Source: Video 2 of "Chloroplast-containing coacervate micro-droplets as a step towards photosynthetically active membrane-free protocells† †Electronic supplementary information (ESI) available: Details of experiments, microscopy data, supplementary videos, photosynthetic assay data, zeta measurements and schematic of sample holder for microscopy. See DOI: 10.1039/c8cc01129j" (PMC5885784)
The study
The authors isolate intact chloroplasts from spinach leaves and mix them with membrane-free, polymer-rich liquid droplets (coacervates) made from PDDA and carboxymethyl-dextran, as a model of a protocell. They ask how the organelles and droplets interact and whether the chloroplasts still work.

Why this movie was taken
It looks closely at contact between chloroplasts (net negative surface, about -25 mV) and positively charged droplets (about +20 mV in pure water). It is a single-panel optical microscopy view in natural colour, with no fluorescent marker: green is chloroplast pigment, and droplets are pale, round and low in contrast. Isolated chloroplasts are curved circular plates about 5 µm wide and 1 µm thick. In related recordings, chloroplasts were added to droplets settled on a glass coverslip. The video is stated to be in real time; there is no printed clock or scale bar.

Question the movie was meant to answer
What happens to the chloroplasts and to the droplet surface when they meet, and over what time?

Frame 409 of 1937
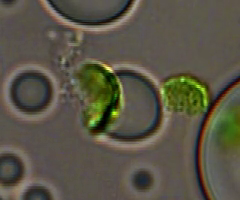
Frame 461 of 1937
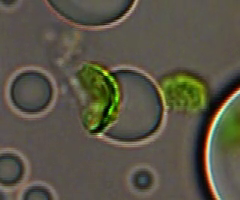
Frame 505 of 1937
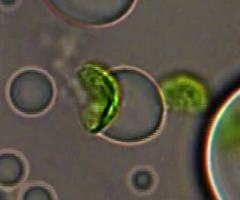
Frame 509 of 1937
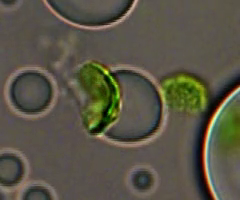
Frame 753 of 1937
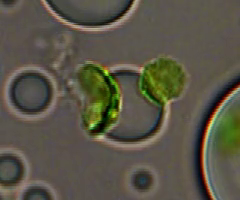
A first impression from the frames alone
Contact and overlap come many seconds before an abrupt first capture. The granular chloroplast rests beside and then overlaps the medium droplet (frames 609-720), while the droplet rim can still be traced. By frame 753 it has jumped inward, the rim ends on its sides, and its inner edge bulges into the polymer liquid. The notes bound the jump at about 0.16 s if playback is 25-30 frames per second. Attraction between opposite charges alone does not predict a long wait at contact followed by a jump. A draining water film, slow polycation adsorption that makes the envelope wettable, or a search for a suitable patch of envelope could each set the delay. The wait and the jump are seen; the barrier is inferred.

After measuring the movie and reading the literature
Chloroplast lingers, then suddenly tilts into droplet
In one filmed encounter a chloroplast sits at, and slowly overlaps, the edge of a polymer droplet for many seconds before snapping into it within four video frames, but a focus change at the snap suggests it had lain at a different height, so the wait need not be a barrier at true contact.

What could not be tested comes first: no depth imaging shows whether chloroplast and droplet touched before the jump, and there is one such event. The inferred barrier is therefore not supported, though not excluded.

The jump is real. Between frames 745 and 749 the chloroplast centroid moves 13.2 px, against 5.3 px for the next largest step before frame 1600, and its inner edge goes from 6.2 to 12.4 px inside the rim. Neighbouring droplets stay still, so this is neither a cut nor a flow kick.

The wait is real only as seen from above. The projected gap closes near frame 261-277 and stays near +1 px until about 573. Overlap then deepens slowly, and faster in the last 25 frames. It is a creep followed by a jump, not a static pause.

Focus suggests a difference in height. When the droplet rim was brought into focus at frames 477-505, the chloroplast beside it blurred. Using a fixed core region, its texture in the rim-defocused plane was 6.3 before capture and 3.1 after; in the rim-sharp plane it was 4.3 before and 6.4 after, and all four texture settings agree. Reference objects did not change at the jump. Against this, the intermediate plane shows little difference (5.7 and 5.1), texture goes on falling for about 50 frames after the jump, it partly follows tilt, and only five frames sample the earlier rim-sharp plane. I infer that the disc met the droplet's shoulder by an edge, out of plane, then tilted and wetted quickly. Movement had already halved near frame 261, which fits a tether, a pinned contact line or wedging between droplets.

Video 1 repeats a projected touch then rapid wetting, but 110 of its 160 frame steps are repeats and no height offset is evident. With the negative droplet, edge contact persists without capture in the 16 frames viewed.

The authors already report edge attachment before wetting within 1 s, geometry-dependent rates and slow conformal wetting on mismatch. Their static surface-capture images and scheme give no kinetics. They do not measure this delay or jump. Film rupture with snap-in, and arrested adsorption by pinning, are known for other particles, and coacervate-liposome wetting over seconds is known. What remains new is a timed description of one encounter. Confocal or side-view filming of many encounters would decide.

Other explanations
(1) True contact with a barrier (water-film drainage, slow polycation adsorption, patch search): about 22%. For: halved mobility and near-zero projected gap from frame 277; abrupt last step; particle-bubble attachment is film rupture then unresolved snap-in. Against: no proof of contact; overlap creeps; focal plane reverses; 1 event. Untested.
(2) First adhesion or tether near frames 257-265, perhaps through debris at the lower-left corner, then a pinned contact line letting go: about 13%. For: steps of 4.0 and 4.3 px there, then reduced movement; debris visible; rough particles pin at interfaces. Against: wedging between two droplets also restrains movement. Untested.
(3) Flow or handling impulse: about 4%. Against: free and small droplets did not move.
(4) Cut or dropped frames: about 1% here, same evidence; present in Video 1.

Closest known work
Nearest: PMC5885784 (opened, source). Same system, edge-first attachment, geometry-dependent rate, slow conformal wetting. Left as new: the measured creep-then-jump in this one event, and the focus reversal.
PMC5467241 (opened in passages): rough silica arrested in metastable positions at oil-water interfaces; different particle and liquid.
PMC10537429 (opened in passages): film rupture and snap-in too fast to resolve; particle-bubble, AFM-driven.
PMC9354246 (opened in passages): coacervate contacts, partly wets and is engulfed by a liposome within about 10 s, up to 20 min in one case; no organelle.
PMC6128866 (opened in passages): proteinosomes internalised by coacervate in a single step; no contact delay in the passages read.

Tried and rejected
Splice or flow impulse: rejected by stationary reference objects. First droplet fit and first free-droplet fit failed and were replaced. Rim distances after about frame 1600 are unreliable. Darkening inside the rim starts at frame 577 and cannot separate the smudge from chloroplast shadow. The Video 1 centroid was contaminated by background, so images and repeat counts only were used. Added on review: fixed-core, multi-scale focus test, which held in the two outer focal planes but not in the intermediate one. Searches for an identical delay found none.

